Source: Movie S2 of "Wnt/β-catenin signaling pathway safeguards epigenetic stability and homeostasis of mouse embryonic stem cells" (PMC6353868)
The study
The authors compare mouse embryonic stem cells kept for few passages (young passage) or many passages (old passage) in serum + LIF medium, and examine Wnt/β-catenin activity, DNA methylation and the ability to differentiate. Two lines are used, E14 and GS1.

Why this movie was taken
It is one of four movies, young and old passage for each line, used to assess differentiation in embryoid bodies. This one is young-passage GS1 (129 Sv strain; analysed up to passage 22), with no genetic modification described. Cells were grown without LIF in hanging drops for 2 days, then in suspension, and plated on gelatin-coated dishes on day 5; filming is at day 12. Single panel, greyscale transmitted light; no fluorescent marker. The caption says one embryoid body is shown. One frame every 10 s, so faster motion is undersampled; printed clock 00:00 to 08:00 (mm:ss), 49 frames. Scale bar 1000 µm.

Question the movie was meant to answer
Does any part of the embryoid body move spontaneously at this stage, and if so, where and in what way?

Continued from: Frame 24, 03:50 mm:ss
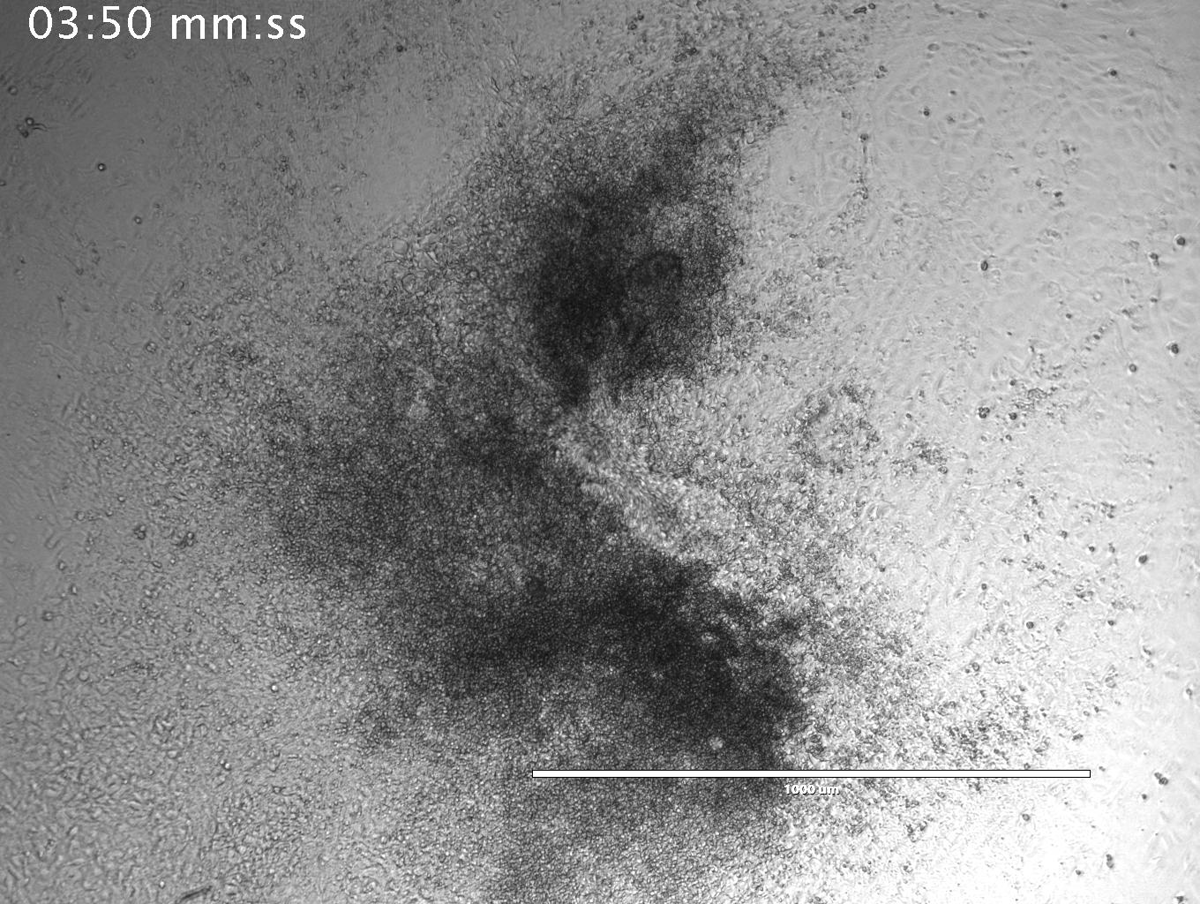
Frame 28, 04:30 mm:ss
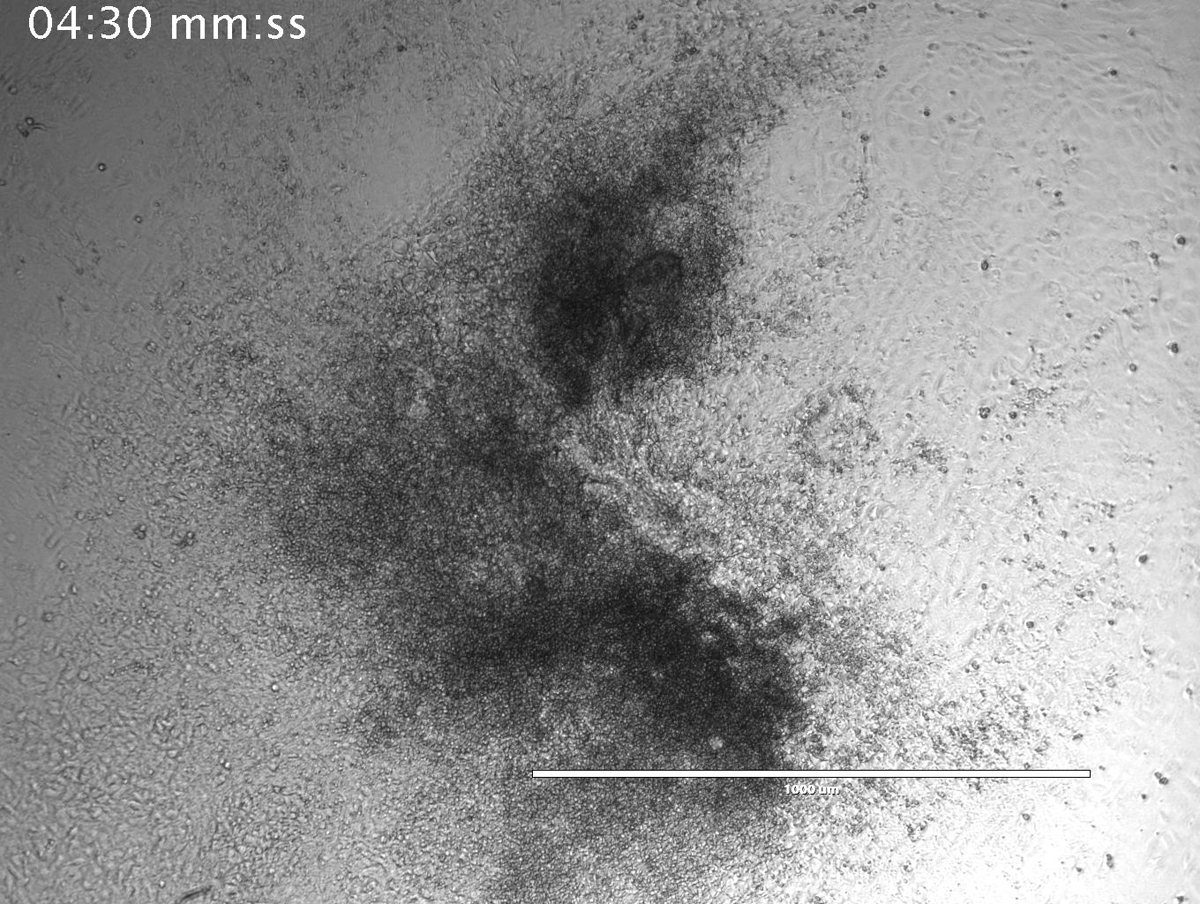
The strip nearly relaxed, rested and then contracted fully again. At 04:00 its cells were within about 1 µm of rest, and the ring-shaped cluster in the outgrowth had moved by about 2 µm, again at the end of the strip's relaxation. Both were at rest at 04:10 and 04:20. At 04:30 the strip is drawn inward by about 5 µm on average and up to 8 µm, with its grain sharp, so the exposure fell at or close to the peak of shortening. The shape matches the contracted shape of 00:20, 01:00 and 01:20.

Active spells had been starting about a minute apart, but this one came 40 s after the last. Small variation in the firing of pacemaker-like cells could explain it: if they beat about once a second, a 1% change in period would shift each 10 s sample by about a tenth of a beat. Irregular bursts remain equally open. The ring-shaped cluster's repeated late movement suggests that the beat reaches it after a delay, perhaps over a slow or roundabout path of coupled cells. That path cannot be seen here.

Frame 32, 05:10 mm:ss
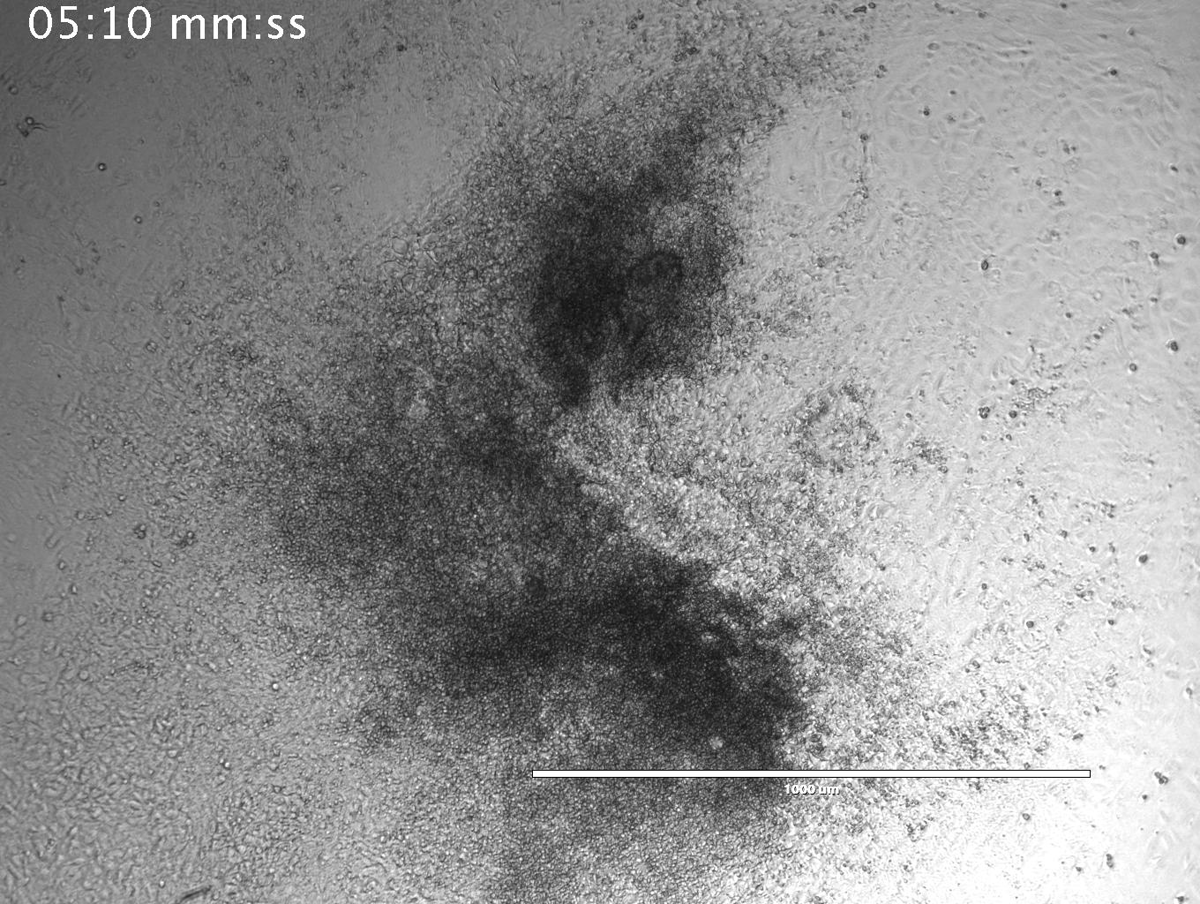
The strip finished another active spell and relaxed to its usual resting arrangement. After full shortening at 04:30, the sample at 04:40 caught it late in relaxation: its cells were about a third of the way into the contracted shape, and the flank of the upper mass had almost let go. The ring-shaped cluster in the outgrowth moved about 2 µm in the same sample. From 04:50 to 05:10 all three areas are at rest, the cells in the same places, with no obvious net shift after five minutes of repeated movement. Elastic recoil to fixed attachments still explains this best.

Five movements of the ring-shaped cluster have now been caught, each while the strip was relaxing or had just relaxed. Chance alignment of an independent beat would be unlikely, so the two patches are probably coupled, with the cluster contracting later. It was still at 03:10, when the strip was also late in relaxation, so the beat may not reach it every time, or it may move only briefly. Samples 10 s apart probably come from separate beats, so the sequence of stages between frames says little about any one contraction.

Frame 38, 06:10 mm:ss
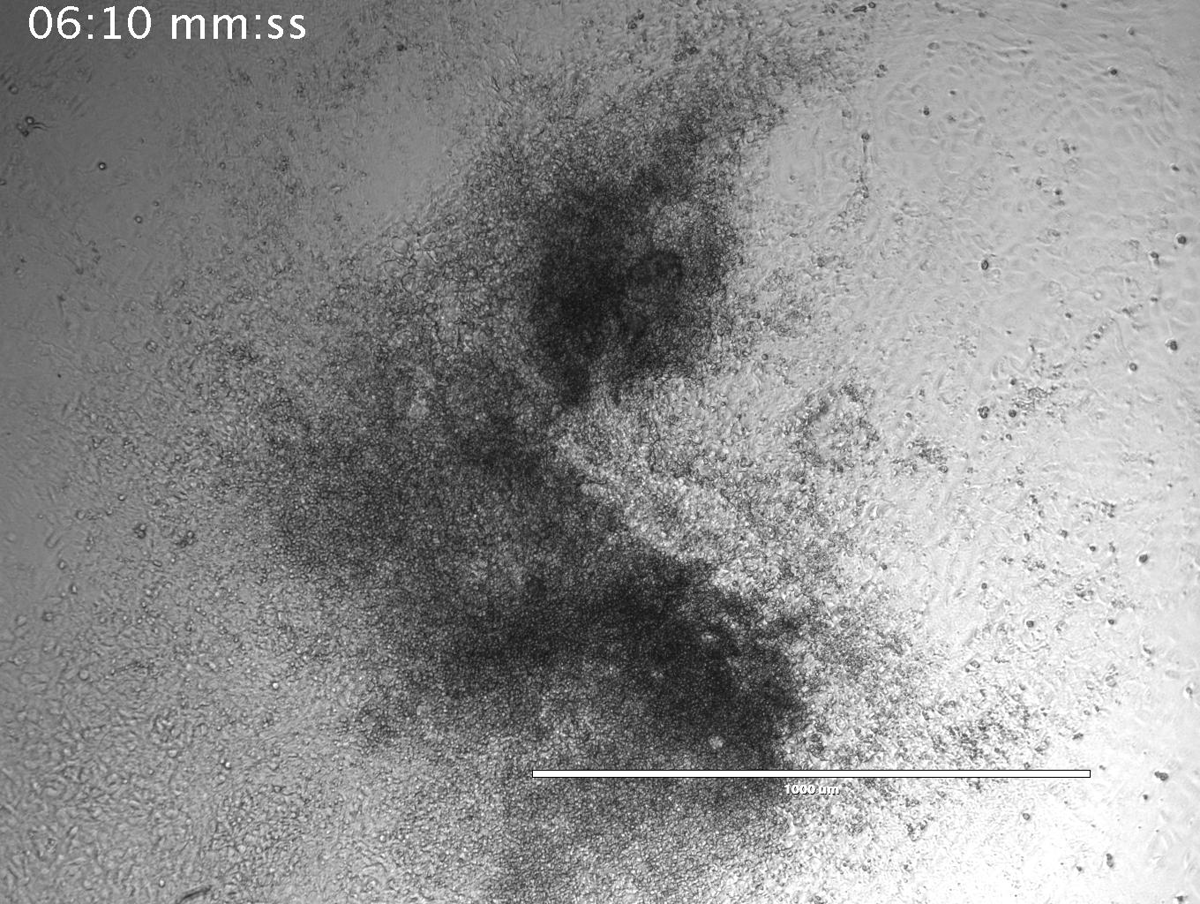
The tissue was caught moving in four samples in a row and then relaxed, so it is still contracting after six minutes. At 05:20 the strip was about 40% drawn in with the flank of the upper mass nearly released, so it was relaxing, and the ring-shaped cluster in the outgrowth had moved by about 1 µm. At 05:30 a contraction was starting: the flank had moved about 2 µm, the strip's upper end was blurred and pulled toward it, and most of the broader part had not moved. At 05:40 the strip was about a quarter drawn in and relaxing. At 05:50 it was fully drawn in and sharp, with the flank still displaced. By 06:00 and 06:10 the cells are back in their resting places.

Relaxing, starting, relaxing and fully contracted cannot follow one another in one slow twitch, so these samples come from several beats. They do not step evenly through the cycle, which suggests variation in pacemaker timing, although a burst of several beats would fit as well. Every sample still lies on the same path, with the flank moving first and the strip after it.

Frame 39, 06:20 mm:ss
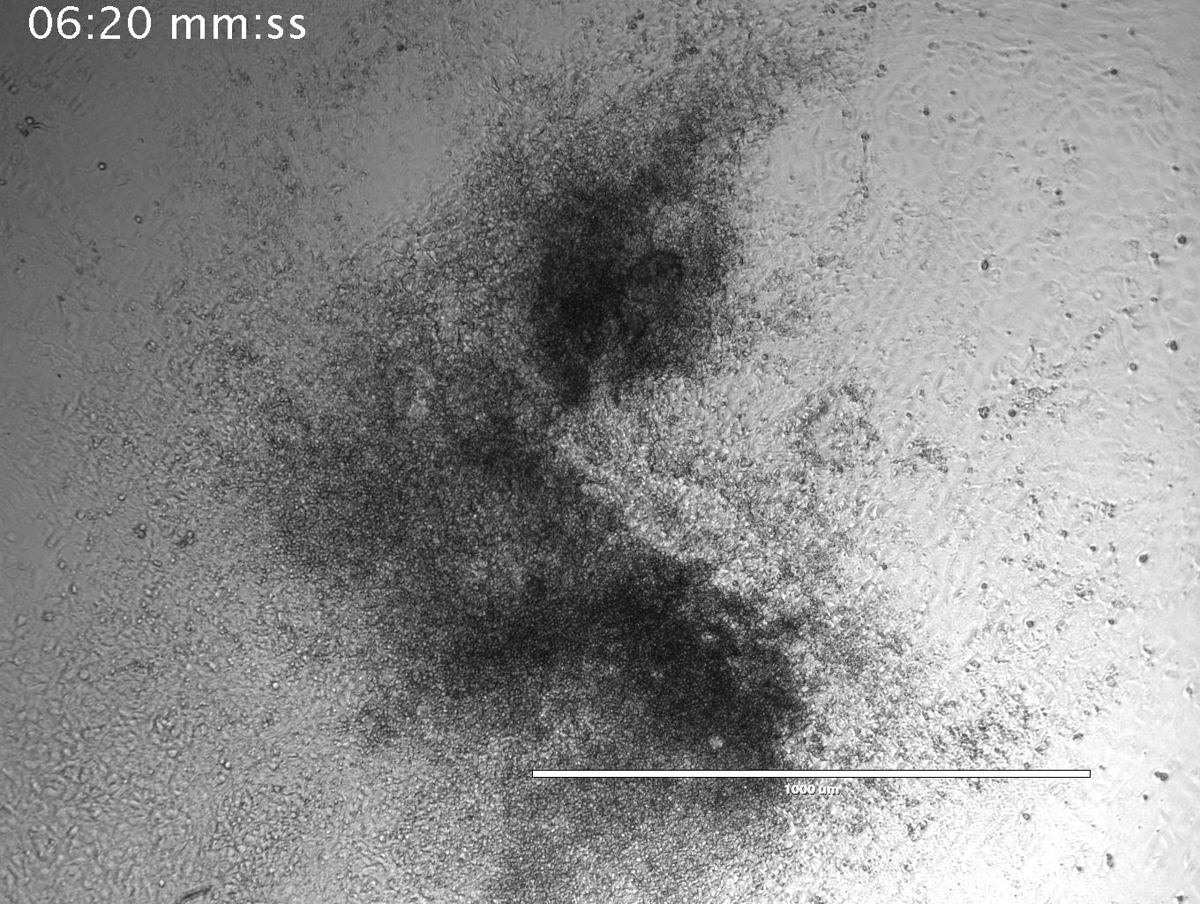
The tissue stays at rest, its cells keeping the same sharp grain in the same places as at 06:10, so this is the third quiet sample in a row. The strip, the flank of the upper mass and the ring-shaped cluster in the outgrowth all lie in their resting positions. Unchanged positions after more than six minutes of repeated movement again suggest that the cells relax fully to a fixed resting length, with no lasting shortening or creep.

Three quiet samples also separated earlier active spells, for example from 04:50 to 05:10. That cannot be read as a true pause, because beats could fall between samples 10 s apart. If pacemaker-like cells keep a similar rhythm, another active spell should be caught within the next few samples. Its exact timing and stage cannot be forecast, because earlier spells began 40 to 60 s apart and opened at different points of the contraction.

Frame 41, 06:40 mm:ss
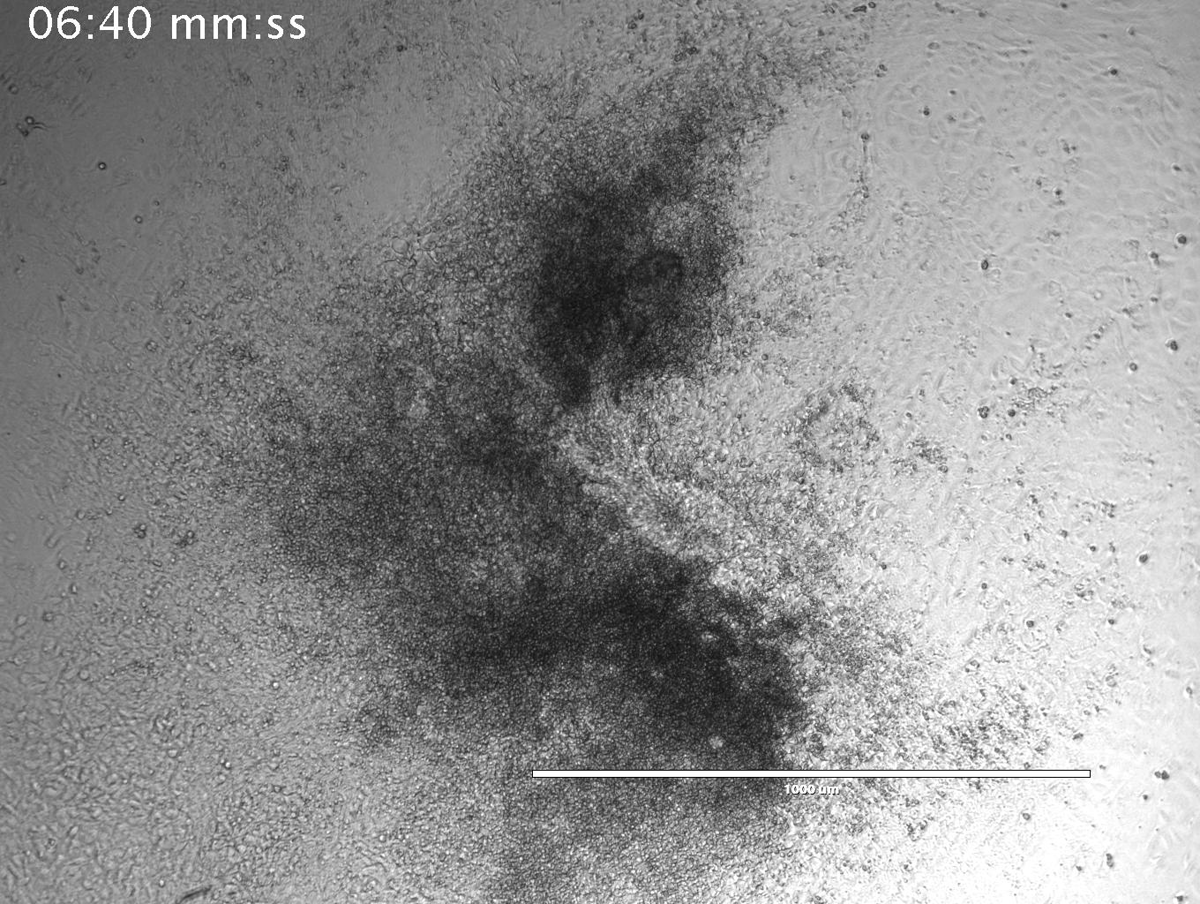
A contraction began beside the upper mass and a later sample caught the strip relaxing, so the tissue is still beating. At 06:30 the strip's cells kept their resting places, but the flank of the upper mass had moved by about 1 µm and was slightly blurred, the earliest stage of a contraction caught so far. At 06:40 the strip is a little over half drawn in, while the flank has largely let go, so the strip is on its way back to rest. The outgrowth stays still.

The flank moved while the strip's broader part did not, as at 02:50, 03:50 and 05:30, which again places the start of the beat in or near the flank. The 06:40 sample resembles 03:00, which likewise came 10 s after the flank was caught starting to move. Two such pairs do not make a rule, since 03:50 was followed by an almost relaxed strip. Coupled cardiomyocytes with slightly variable timing would suffice, and bursts would too.

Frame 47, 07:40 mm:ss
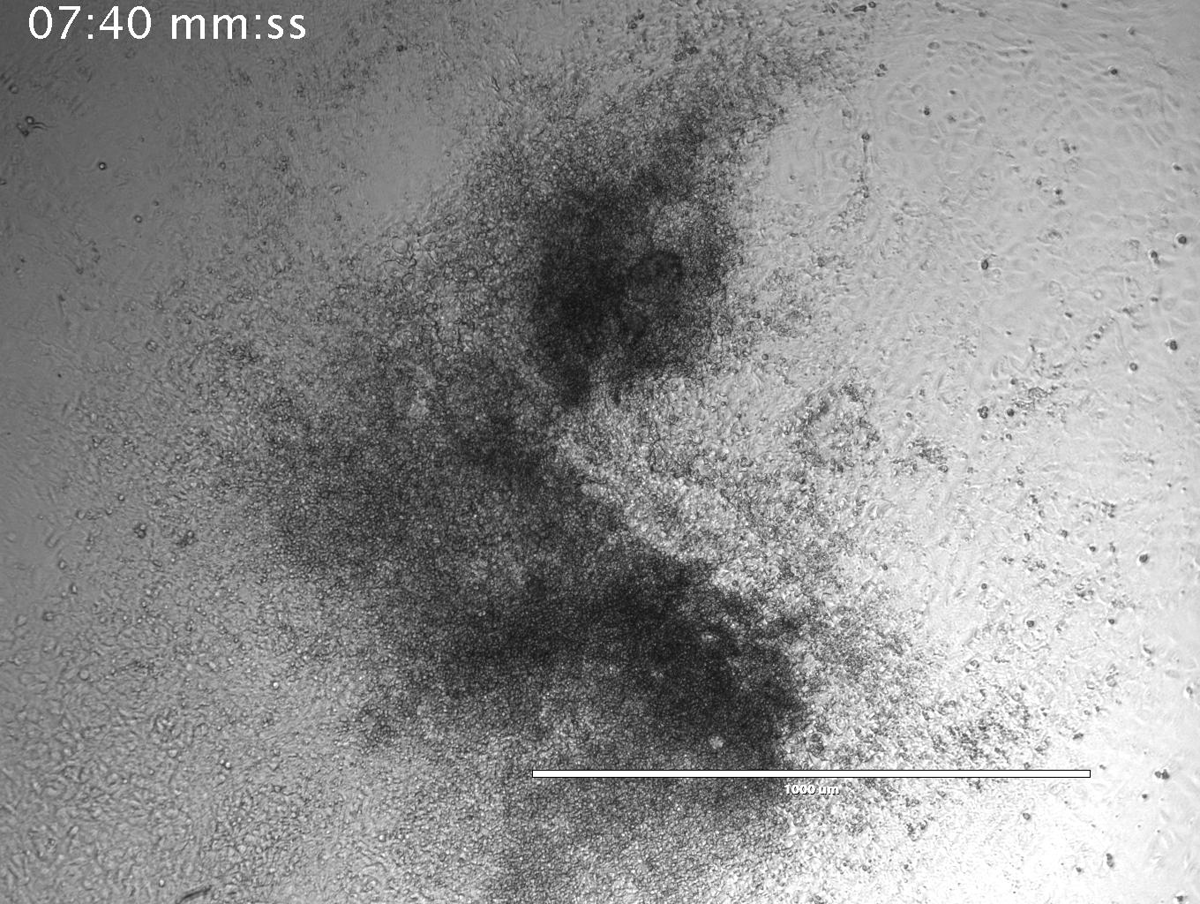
The tissue rested, then contracted once more and relaxed. From 06:50 to 07:10 the cells held their resting places. At 07:20 the flank of the upper mass had moved about 1 µm while the broader part of the strip had not, so a beat was just starting. At 07:30 the strip is fully drawn in, its cells up to about 8 µm from rest and sharp, with the flank still displaced. By 07:40 everything is back in place. The strip's contracted shape is essentially that of 05:50.

A sturdier measure than the order of stages is how often the tissue was found displaced: about 25 of 47 samples, counting the flank and partial states. If sampling covers the beat fairly evenly, the tissue is displaced for roughly half of each cycle and rests otherwise. Purified mouse embryonic stem cell-derived cardiomyocytes beat about 43 times a minute in one study (PMC4575154); at that rate half a cycle would be about 0.7 s, plausible for a contraction and relaxation. Bursts would break the estimate, and the true rate here is unknown.

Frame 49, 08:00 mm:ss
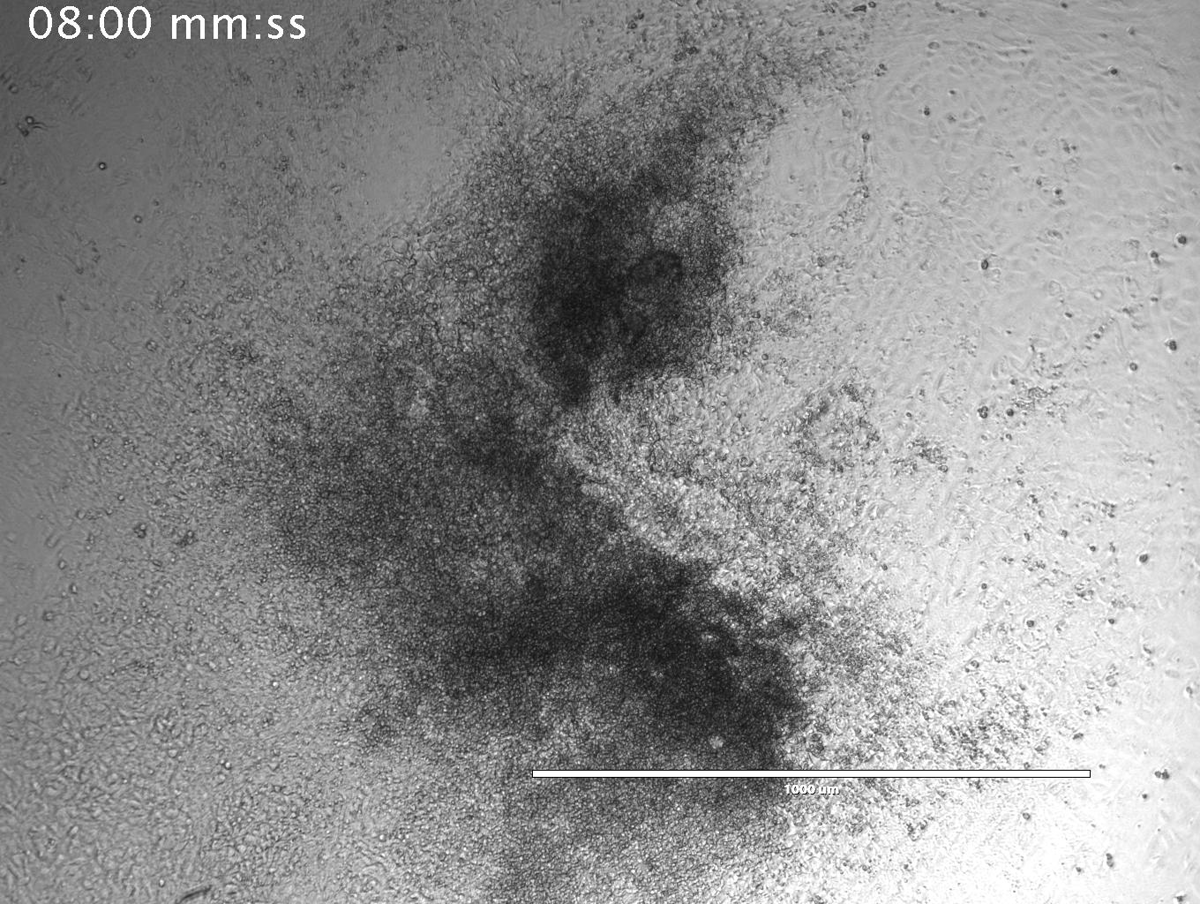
The tissue is at rest as the movie ends, its cells keeping the same sharp grain in the same places at 07:50 and 08:00 as at 07:40. After eight minutes of repeated movement they still return to one resting arrangement, with no visible lasting shortening.

The strip also has one contracted arrangement, caught sharp in six samples: 00:20, 01:00, 01:20, 04:30, 05:50 and 07:30. So it slows or pauses near full shortening before it relaxes, while blur marks the faster opening of the contraction, when the flank of the upper mass moves ahead of the strip. Brief twitches of this kind suit heart muscle.

This young-passage GS1 embryoid body does move spontaneously, along a band that runs down the flank of the upper mass into the strip, and in a small ring-shaped cluster in the outgrowth that moves late. Coupled cardiomyocytes are the likeliest source, which would mean these cells differentiated as far as working heart muscle. The movie cannot give the beat rate, confirm cell identity, or by itself link this to Wnt/β-catenin activity.

